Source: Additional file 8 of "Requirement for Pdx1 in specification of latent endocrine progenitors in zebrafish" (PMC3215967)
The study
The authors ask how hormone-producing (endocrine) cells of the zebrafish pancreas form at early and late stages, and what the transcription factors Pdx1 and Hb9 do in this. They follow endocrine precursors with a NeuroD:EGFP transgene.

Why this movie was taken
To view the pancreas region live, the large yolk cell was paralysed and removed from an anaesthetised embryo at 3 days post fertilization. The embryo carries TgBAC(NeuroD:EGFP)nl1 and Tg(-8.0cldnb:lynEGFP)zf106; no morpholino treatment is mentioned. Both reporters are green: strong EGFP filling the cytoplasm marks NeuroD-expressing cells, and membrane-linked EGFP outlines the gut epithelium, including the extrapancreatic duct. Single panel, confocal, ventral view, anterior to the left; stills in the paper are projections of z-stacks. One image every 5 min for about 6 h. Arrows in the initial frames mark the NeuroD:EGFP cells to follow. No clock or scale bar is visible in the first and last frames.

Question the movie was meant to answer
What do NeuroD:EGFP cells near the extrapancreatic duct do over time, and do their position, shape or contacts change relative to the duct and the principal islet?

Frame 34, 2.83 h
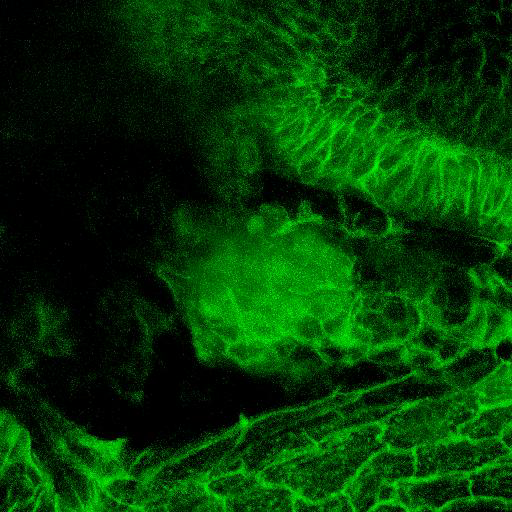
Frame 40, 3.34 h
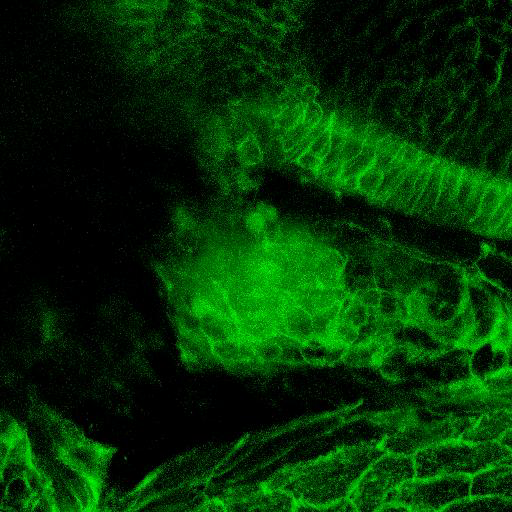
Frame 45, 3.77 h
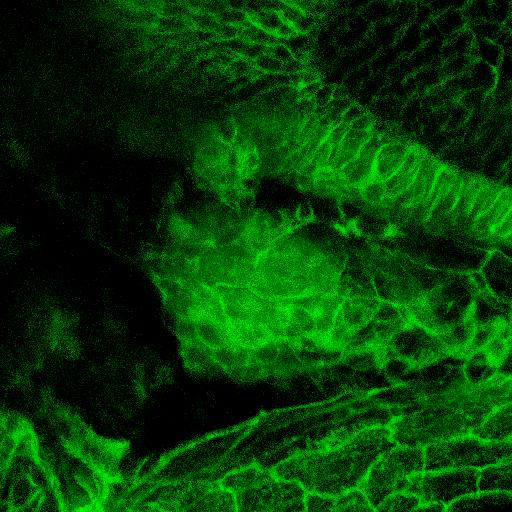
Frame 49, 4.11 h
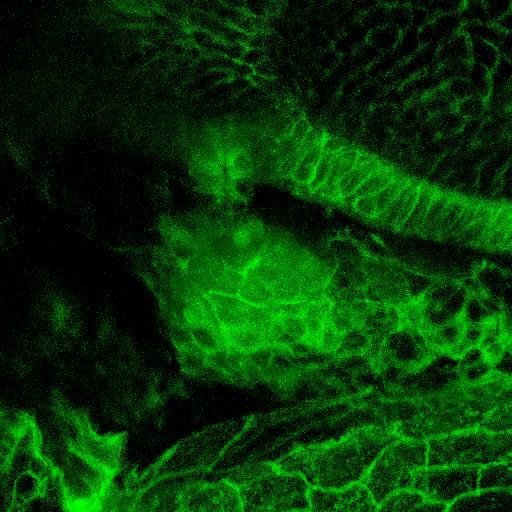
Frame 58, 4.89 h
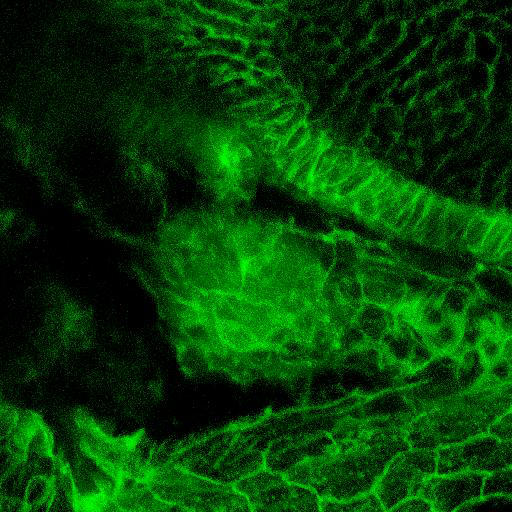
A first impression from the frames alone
NeuroD bodies and the border strand appear in alternation, roughly once an hour. Seen: the branched strand is strong around 2.6-2.9, 3.6-3.9, 4.5-5.0 and 5.8-6.0 h and weak around 3.1-3.3, 4.1-4.3 and 5.1-5.7 h. The rounded NeuroD body does roughly the reverse: clear near 3.1-3.3, 4.1-4.3 and 5.1-5.5 h, and dim near 2.8, 3.8, 4.6-4.9 and 6.0 h. The notes treat each loss and return separately; the alternation suggests one shared cause. Inference: two structures at different depths are rising and falling through the imaged volume, through refocusing by the operator, slow tissue contraction, or faster gut motility sampled every 5 min and so aliased into a slow rhythm. It matters because it argues against reading the late loss of the cells as entry into the islet, and because a real tissue rhythm at this stage would be unexpected. Only three to four cycles are seen, so periodicity is not established.

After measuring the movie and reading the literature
Slow focus wobble probably hides, reveals pancreas cells
In one zebrafish pancreas movie, a pancreas cell and a nearby membrane strand take turns appearing about once an hour, most likely because the preparation slowly shifts up and down through the imaged slice rather than because the cells are changing.

What cannot be tested comes first: there are no raw z-stacks, focus log or fixed bead, so axial motion and its cause are inferred, from one movie of one embryo.

What is seen is solid. The followed NeuroD:EGFP body and the membrane strand at the gut-facing edge of the islet alternate. Between frames 28 and 71 they are anticorrelated (r = -0.73 raw, -0.71 detrended; p = 0.011). Three of three strand maxima fall at body minima and three of three body maxima at strand minima. The same tracker at seven nearby positions gives r between -0.20 and +0.43, so it is not a general effect of the measurement.

The rhythm is not limited to the pancreas. Whole-frame brightness has troughs at frames 17, 28, 39, 50 and 63. Of 64 image blocks, 31 have clear power at 12 frames; 25 of these are in phase and 1 is opposed. Skin far from the islet follows the strand (r = 0.69, p = 0.002). Gain or laser change does not fit. I read this as slow shared movement of the preparation through the displayed slice, most likely technical drift (about 65%). Temperature cycling is plausible in a 28 C room with no focus lock mentioned but untested; temperature drift and cyclic z jumps are known elsewhere (PMC10022679).

Several measurements count against a simple rigid wobble. Only 4 of 10 regions return to the same fine pattern at the same phase; sharpness has no significant period in 7 of 7 regions away from the border; top/gut brightness alone is not periodic (p = 0.20) and skin-gut coupling is borderline (p = 0.052). Non-rigid tissue movement is therefore a live rival. With 4-5 cycles, "about hourly" is a description, not a proven clock. The other movie cannot test it.

The consequence is limited but useful. Two of the three dimmings of the body reverse, so those are not entry into the islet. The paper's last still matches about frame 45, a body-dim phase, and the movie continues with the body clear again at frames 49-52. This does not disprove the paper: the cells do come to lie against the islet, successive body peaks weaken (0.53, 0.53, 0.33), and the final dimming is undecided. The paper neither reports nor plots the alternation. I class it as a probable imaging artefact.

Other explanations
1. Slow movement of the embryo or exposed viscera (body-wall tone, swelling, agarose): about 15%. For: 33 of 64 blocks lack clear rhythm, as non-rigid motion would give. Against: no known hourly rhythm; not separable from focus drift in this movie.
2. Operator refocusing or manual slice choice: about 10%. For: movie assembled from stacks; large jumps in frames 2-7. Against: smooth changes afterwards, no steps at switch times.
3. Gut or pancreas contraction, true or aliased: about 7%. For: gut shares the phase; regional sharpness is uneven. Against: skin tracks the strand (r = 0.69); anaesthetised embryo; aliased irregular contraction should not give smooth curves. No faster imaging exists to test aliasing.
4. Gain, laser or lamp: about 2%. Against: opposite behaviour of body and strand, flat islet percentiles, stable photon transfer.
5. Reporter oscillation: about 1%. EGFP is too stable to fall and recover in about 30 min (established knowledge).
6. Entry into the islet as cause of dimming: against it, 2 of 3 dimmings (frames 46 and 58-59) reverse. The third, at the end, is untested because the movie stops; body maxima weaken (0.53, 0.53, 0.33, final 0.16), which entry could explain.

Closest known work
Nearest opened: PMC10022679 (Fast4DReg, passages read). Same: live-imaging drift attributed to temperature and thermal expansion, and a dataset whose stage jumps cyclically along z. Differs: no hourly cycle, other samples. What is left as new is only that this particular movie carries such a wobble and that it affects how its endpoint reads.
PMC5818004 (opened, passages): later zebrafish islet-cell imaging; same clustering and protrusions, no hourly rhythm in the passages read.
Seen only in search, not opened: PMC5943362 (focus control in time-lapse), PMC4803185 (segmentation-clock oscillators). Searches on gut motility and hourly pancreas rhythm gave no matching case.

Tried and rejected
Fixed body ROI missed the cell; replaced by tracked contrast, checked with 7 offset controls. Lag-averaged self-similarity showed no second peak in 9 of 10 regions and only a slow one in skinR. Phase-matched return test positive in 4 of 10. Lateral displacement inconsistent (r -0.11 to 0.57) and its tracker has edge-window bias. Sharpness rhythm outside the border not significant in 7 of 7 regions. Area fraction versus mean (r = 0.94-0.98 above 40 grey levels) is close to circular and is not used as evidence. Gain/laser rejected. A 10 min frame interval was considered from Fig 4E and rejected for frames 25-45.

